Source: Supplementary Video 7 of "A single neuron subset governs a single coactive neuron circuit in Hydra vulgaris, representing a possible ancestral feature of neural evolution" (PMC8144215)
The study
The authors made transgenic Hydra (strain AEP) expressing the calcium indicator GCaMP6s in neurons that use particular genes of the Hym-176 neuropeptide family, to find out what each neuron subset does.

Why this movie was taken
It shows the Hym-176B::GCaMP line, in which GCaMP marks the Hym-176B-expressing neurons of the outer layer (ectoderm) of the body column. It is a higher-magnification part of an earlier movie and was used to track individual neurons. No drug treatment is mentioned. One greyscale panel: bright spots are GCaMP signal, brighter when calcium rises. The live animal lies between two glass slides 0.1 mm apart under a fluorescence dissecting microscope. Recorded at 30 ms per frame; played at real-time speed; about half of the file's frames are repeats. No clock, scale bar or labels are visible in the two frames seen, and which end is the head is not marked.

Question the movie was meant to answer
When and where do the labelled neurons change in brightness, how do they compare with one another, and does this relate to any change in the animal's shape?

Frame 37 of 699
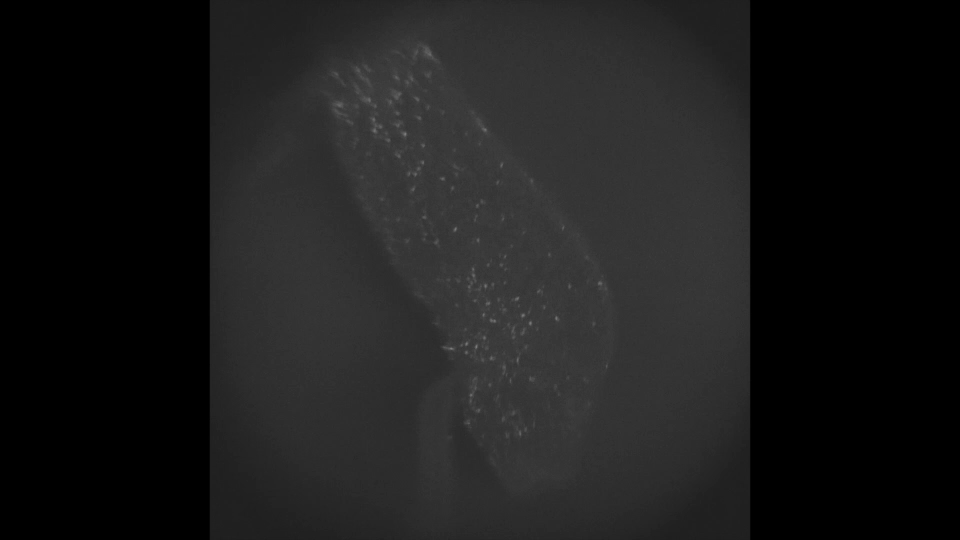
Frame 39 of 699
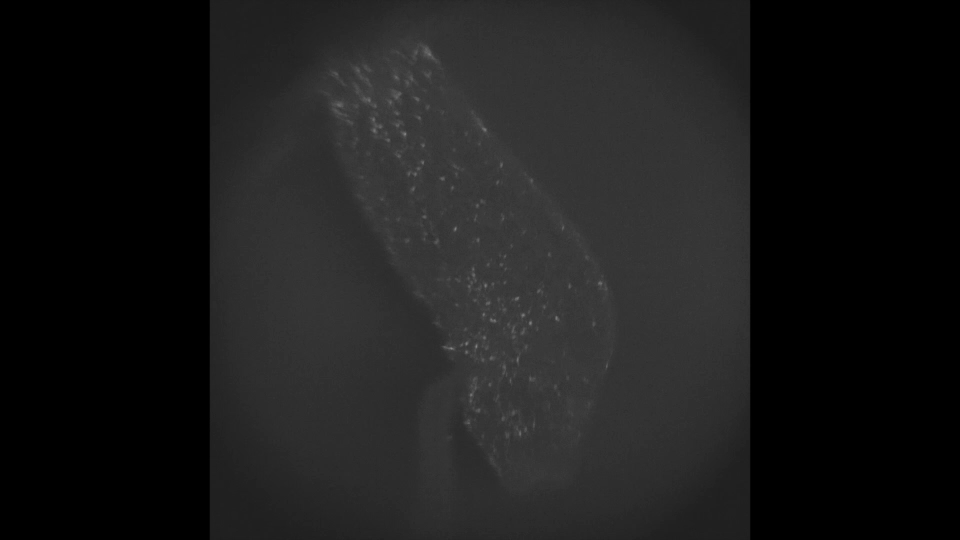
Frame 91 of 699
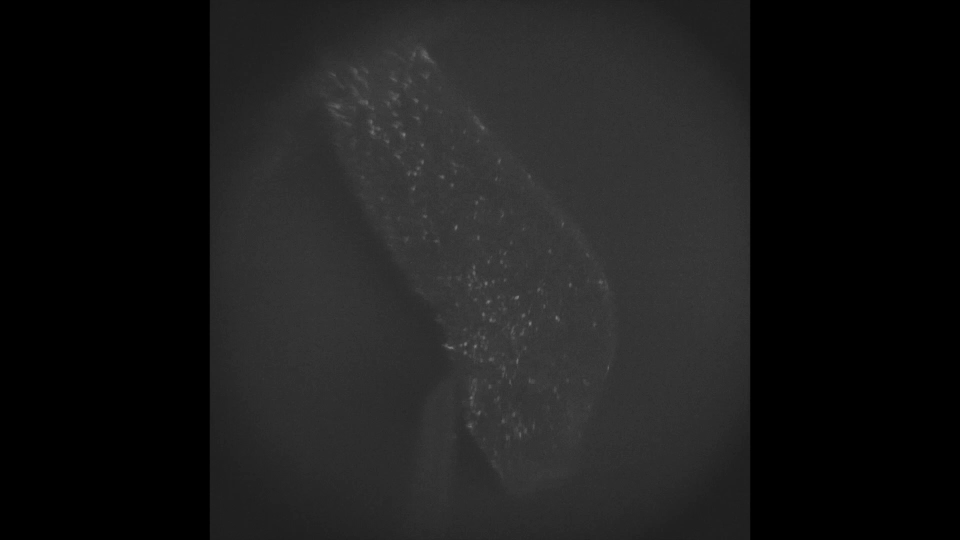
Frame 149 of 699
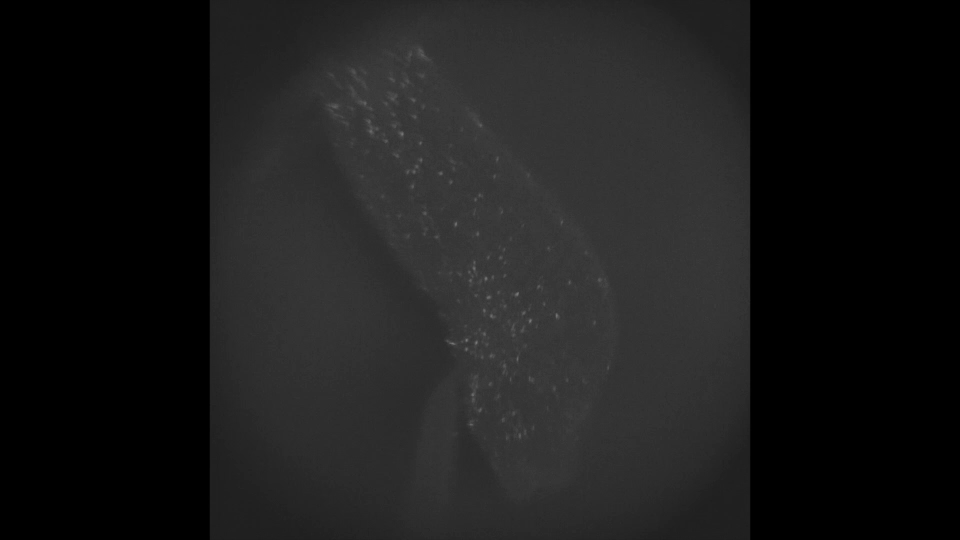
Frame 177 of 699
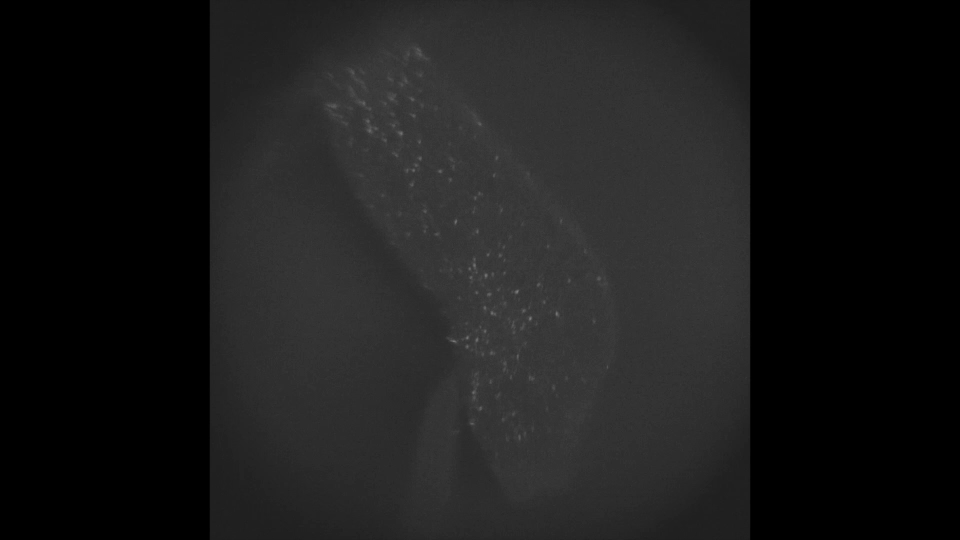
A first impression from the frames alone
Each shared pulse acts as a brake on an elongating column instead of starting a full contraction. Seen: four column-wide calcium rises (frames 37, 179, 359 and 567-569) each interrupt lengthening. The tracked rates change from about 2.0 to 0.5, 1.2 to -2.7, 4.0 to 0.1 and 4.9 to -1.6 % per second, about 0.1-0.2 s after calcium rises. No whole-animal contraction follows. Known: ectodermal fibres are longitudinal, and Hym-176B neurons have been assigned to the contraction-burst circuit. Inference: a single discharge of a contraction circuit may give only a small increment of longitudinal tone, so pulse spacing would set body length in a graded way. The background asks whether firing relates to shape but does not describe sub-contraction braking.

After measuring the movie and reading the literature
Each nerve pulse briefly slows Hydra lengthening
In one Hydra, lengthening slowed after all four firings of the labelled body nerve net (clearly after three, barely after one), an effect the source paper already plots and calls the start of contraction.

The tests that would show a pulse causes braking (evoking or silencing single pulses, muscle calcium, a second animal) could not be run. What follows is timing in one animal.

This Hydra is re-extending after a contraction burst seen in the parent movie. Its labelled body net fires four times in the clip. I tracked 154 neurons. Along a head-mid-foot centreline, lengthening slowed after 4 of 4 pulses, by 1.9 % per second on average (shift p = 0.015), and turned to shortening after 2 of 4. The bend came 0.23 s after calcium for pulses 2-4 and 0.52 s for pulse 1. The four largest decelerations in the clip all follow pulses, but pulse 1 is barely above the largest non-pulse event. Width went from narrowing to widening at 4 of 4.

Other measures disagree. The median of all axial neuron pairs slowed after only 1 of 4 pulses (p = 0.30), and at pulse 1 both within-half pair strains moved the wrong way. The column is not uniformly elongating: the foot-ward half lengthens by about a third while the head-ward half shortens by about a tenth.

The parent movie of the same animal gives eight pulses, four of them new. All-axial lengthening slowed in 8 of 8 (p = 0.019) and narrowing slowed in 8 of 8 (p = 0.019), reversing in 5. For the four new pulses alone, the width effect holds (4 of 4, p = 0.031), the axial effect is not significant (p = 0.20), and the lower half slowed in only 1 of 4. I measured no other animal successfully: Movie 9 was too noisy.

The source paper already contains the result. Figure 2D plots this recording and marks a 'start of contraction' after each of these four spikes. The text reports contraction within 0.4 s after 24 of 27 excitations, and the Methods define its onset from the second difference of distance. Figure 2A, from a foot-circuit animal, shows a lengthening staircase at spikes. I did not open Fig. 1C,D or S2B as images; their captions describe positions and intensities. Single contraction pulses are described in PMC8324302, and Hym-176B neurons belong to the contraction-burst circuit in PMC10942621.

My reading, at about 0.7: one pulse gives one small contraction that looks like a brake because it falls on an extending body. Muscle tone is inferred. That pulse spacing sets length is untested. A rival, that fast lengthening promotes pulses, is hinted at by ramps before 2 of 4 pulses. What remains as new is small: the width change and the opposite halves, in one animal.

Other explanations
1. Fast lengthening or stretch promotes the pulse, so the later fall is partly regression from a peak. For: rate ramps up before pulses 3 and 4 (2 of 4), also visible in Fig. 2A. Against: no such ramp before pulse 2, which is followed by clear shortening. About 0.2 as main cause; may coexist.
2. Chance alignment with an independent shape rhythm. Against: shift p 0.012-0.040 on centreline and width. For: only 4 events, near-periodic, several length measures tried without correction. About 0.05.
3. Measurement artefact (brightness shifting spot centres, focus, bending, encoding). For: results depend on the length measure; the parent movie has brightness steps near frames 250 and 381, probably encoding (inference). Against: those steps are not at pulses, and length and width change in opposite directions. No dedicated brightness control was run. About 0.05.
4. Pulse spacing sets body length in a graded way (the reader's extension). Compatible, untested: four intervals or fewer, no manipulation; a single global tone does not explain why the two halves change oppositely.

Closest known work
Nearest: PMC8144215 (source, opened): same animal, same pulses, same measure, called contraction onset. Left as new: only the width change and the opposite behaviour of the two halves, in one animal.
PMC8324302 (opened by passages): single contraction pulses occur apart from bursts, about 17% of spontaneous activity; elongation rate not measured in passages read.
PMC7452734 (opened by passages): elongation-contraction cycle, CB pulses in nerve and muscle calcium; no per-pulse length rate in passages read.
PMC10942621 (opened by passages): ec1/ec5 equals the CB circuit, CB activity correlated with contraction; no per-pulse braking in passages read.
PMC11452936: opened, no matching passages.
Dupre and Yuste 2017, Szymanski and Yuste 2019, Passano and McCullough 1963/64: not opened, known only as cited in these papers.

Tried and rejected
All-axial pair strain, main movie: slows after 1 of 4 pulses (p = 0.30). Foot-half pair strain: 3 of 4 (p = 0.12). Head-half pair strain: 3 of 4 (p = 0.019 at 0.8 s, 0.089 with the later window). Head-mid span: p = 0.015 at 0.8 s, 0.222 with the later window. Centreline and chord lengths are partly sensitive to bending, which was not removed. Parent end-to-end span: p = 0.053 for 8 pulses, 0.41 for the 4 extra pulses; parent lower half p = 0.072 and 0.72. Movie 9 spot-cloud spread too noisy, and its file frames do not match the paper's spike times at 30 ms per frame. Movies 10 and 15: spot-signal metric in Movie 10 dominated by regular jumps; both show mostly contraction. No correction was made for the number of measures tried.

